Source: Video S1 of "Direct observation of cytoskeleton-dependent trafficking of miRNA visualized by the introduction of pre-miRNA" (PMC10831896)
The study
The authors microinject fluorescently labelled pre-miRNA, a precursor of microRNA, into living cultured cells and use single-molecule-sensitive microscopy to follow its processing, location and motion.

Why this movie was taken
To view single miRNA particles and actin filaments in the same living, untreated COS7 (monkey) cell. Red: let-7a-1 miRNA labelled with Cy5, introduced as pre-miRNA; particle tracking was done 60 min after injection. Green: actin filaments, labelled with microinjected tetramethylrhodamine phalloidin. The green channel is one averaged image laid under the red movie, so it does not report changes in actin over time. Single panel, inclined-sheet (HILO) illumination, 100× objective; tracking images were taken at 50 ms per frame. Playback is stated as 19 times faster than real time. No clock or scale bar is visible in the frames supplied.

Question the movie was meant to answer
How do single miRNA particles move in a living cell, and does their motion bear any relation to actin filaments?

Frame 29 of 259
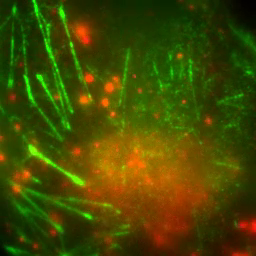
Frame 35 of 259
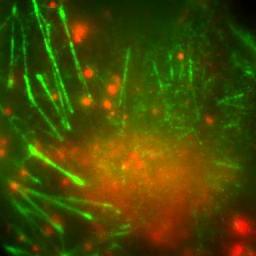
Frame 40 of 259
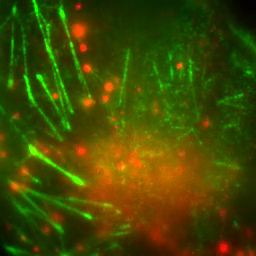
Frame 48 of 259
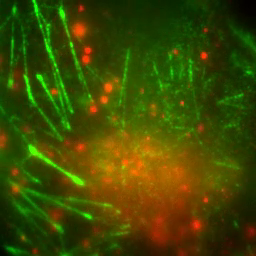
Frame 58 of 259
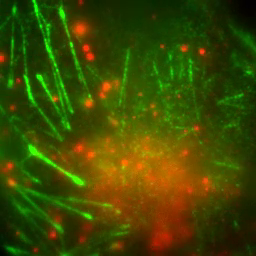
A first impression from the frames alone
One spot on a short bundle is occupied in at least three separate episodes. Seen: a particle lies at almost the same point on this bundle around frames 29-30, 45-52 and 89-96, and other sheet frames in between lack a clear particle there. Note 13 only hinted at recurrence between two of these visits. Inference: a local feature, such as a bundle defect, adhesion, ER contact or crossing microtubule, may catch passing cargo repeatedly. Chance is a real alternative because particle density near the haze is high.

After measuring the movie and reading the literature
Repeat particle visits to one actin bundle: chance-level
Red microRNA spots do sit on the middle of one short actin bundle several times, but this crowded part of the cell gives about as many repeat visits by chance, so a special catching site is not shown.

The refutation test came out against the claim. One site, on one bundle, in one cell, has three claimed episodes. All three contain real spots, but its occupancy is not distinguishable from chance.

Fits show particle-like spots in about frames 23-43, 44-58 and from 86, on an averaged green image that does not drift. The description needs correcting. A dim spot beside the bundle persists in frames 40-43 until a bright one appears abruptly in frame 44, so the first two episodes may be one. The third mostly lies 0.4-0.65 um away, beside the bundle axis, and lasts nearby to about frame 117. The second and third are separate: the second particle leaves in frames 58-60.

Each track was shifted by 4-12 px to keep local crowding. The target had 4 dwell visits, one a later pass, and 28 occupied frames, against 2.8 and 18 expected (p=0.26 and 0.22). Across eight choices of radius and dwell time it was above the null mean in 8 and significant in 0. Points off the bundle reach 4-5 visits and 33-39 frames, and dwell visits are not enriched on actin ridges here. The test finds hot spots elsewhere, and two synthetic extra visits to this site give p=0.025. A weak trap would be missed.

Some measurements go the other way. Tracks in this region recur above the null over all gaps beyond five frames (0.296 vs 0.225, p=0.035), and the target pixel's occupied time is in the upper 4-14% of its surroundings. Splitting by gap places the main-movie excess at short gaps: ratio 2.87 for 2-10 frames, 1.58 for 10-30, and 1.05 beyond 30 (0.91 in this region). This fits one particle briefly lost, or brief local trapping, better than a lasting site; which of these is untested. The two other movies keep a long-gap excess, largest in the cell with disrupted cytoskeleton, so recurrence alone does not indicate capture by filaments.

The paper classes most tracks as stationary and warns that tracks lie off as well as on the cytoskeleton. Its Figure 3B, the same cell, already shows a track cluster midway along this bundle, without comment. The nearest opened paper shows lysosomes stalling at dendritic actin patches, tested by actin disruption. Nothing new is established here.

Seen: repeated occupancy within about half a micron. Untested: mechanism, particle identity and dwell in seconds, since microtubules, ER and adhesions are unlabelled and the frame interval is unknown.

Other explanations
1. One particle changing depth or brightness accounts for episodes 1 and 2 (about 35% for that pair). For: a dim spot at (188,136) in f40-43. Against: at f44 it shifts about 4.8 px and amplitude goes from 26 to 113, equally a new arrival. It does not cover episode 3.

2. The same particle returning for episode 3 (about 20%): the one leaving in f58-60, or the large neighbour at (197,127) lost at about f80. For: timing; recurrence at gaps of 10-30 frames is above the null. Against: no continuous path seen; a moderate spot at (189,138) in f81-84 leaves it ambiguous.

3. A real local trap (bundle defect, adhesion, ER or microtubule contact) (about 7%). For: counts above the null mean in 8 of 8 settings. Against: 0 of 8 significant, off-bundle neighbours as occupied, episode 3 displaced, no long-gap excess in the region. Co-imaging of microtubules, ER or paxillin needed and not available.

4. Static bleed or compression (under 3% for the main episodes): fixed maxima of DoG mostly 5-12 exist, but the episodes peak at about 30-77 and move.

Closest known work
Nearest opened: PMC6669925 (passages): lysosomes in neuron dendrites frequently stall at F-actin patches, which act as a barrier and a myosin Va tether; latrunculin increases mobility. Same idea of cargo halting at a local actin feature; differs in cargo and cell type, and it had mapped patches and a perturbation.
PMC5563073 (opened, passages): RNA granules dock at axon branch sites, with comparison to random positions. Similar docking; different tissue, tested association.
PMC5461480 (abstract only): myosin Va liposomes go straight, turn or terminate at actin intersections in vitro.
PMC4764586 (abstract only): hot-spot mapping from single mRNA and ribosome tracks.
Source PMC10831896 (opened): stationary and confined miRNA, tracks on and off actin.
What is left as new: nothing established; only an unproven weak trap.

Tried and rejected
Faults: no drift at tested frames, no repeated frames (smallest mean red difference 2.8), red mean falls from 76 to 42, little saturation. Bleaching does not create later, brighter episodes.
Thresholds 15, 20, 25 give the same target visit count. Simple annulus comparison: high target occupancy (upper 4-14%) but ordinary visits; against shifted tracks a point that occupied occurs somewhere in every run.
Actin preference: none in the region; 0.154 vs 0.143 (sd 0.008) over the movie, and a positive 0.432 vs 0.310 in mmc3, whose green is microtubules.
My earlier argument that recurrence is strongest in the disrupted cell is weak support: that movie has large static clusters, and a check used a lower threshold for it. The ordering holds at a common threshold. A check gave no output and was rerun as a check.

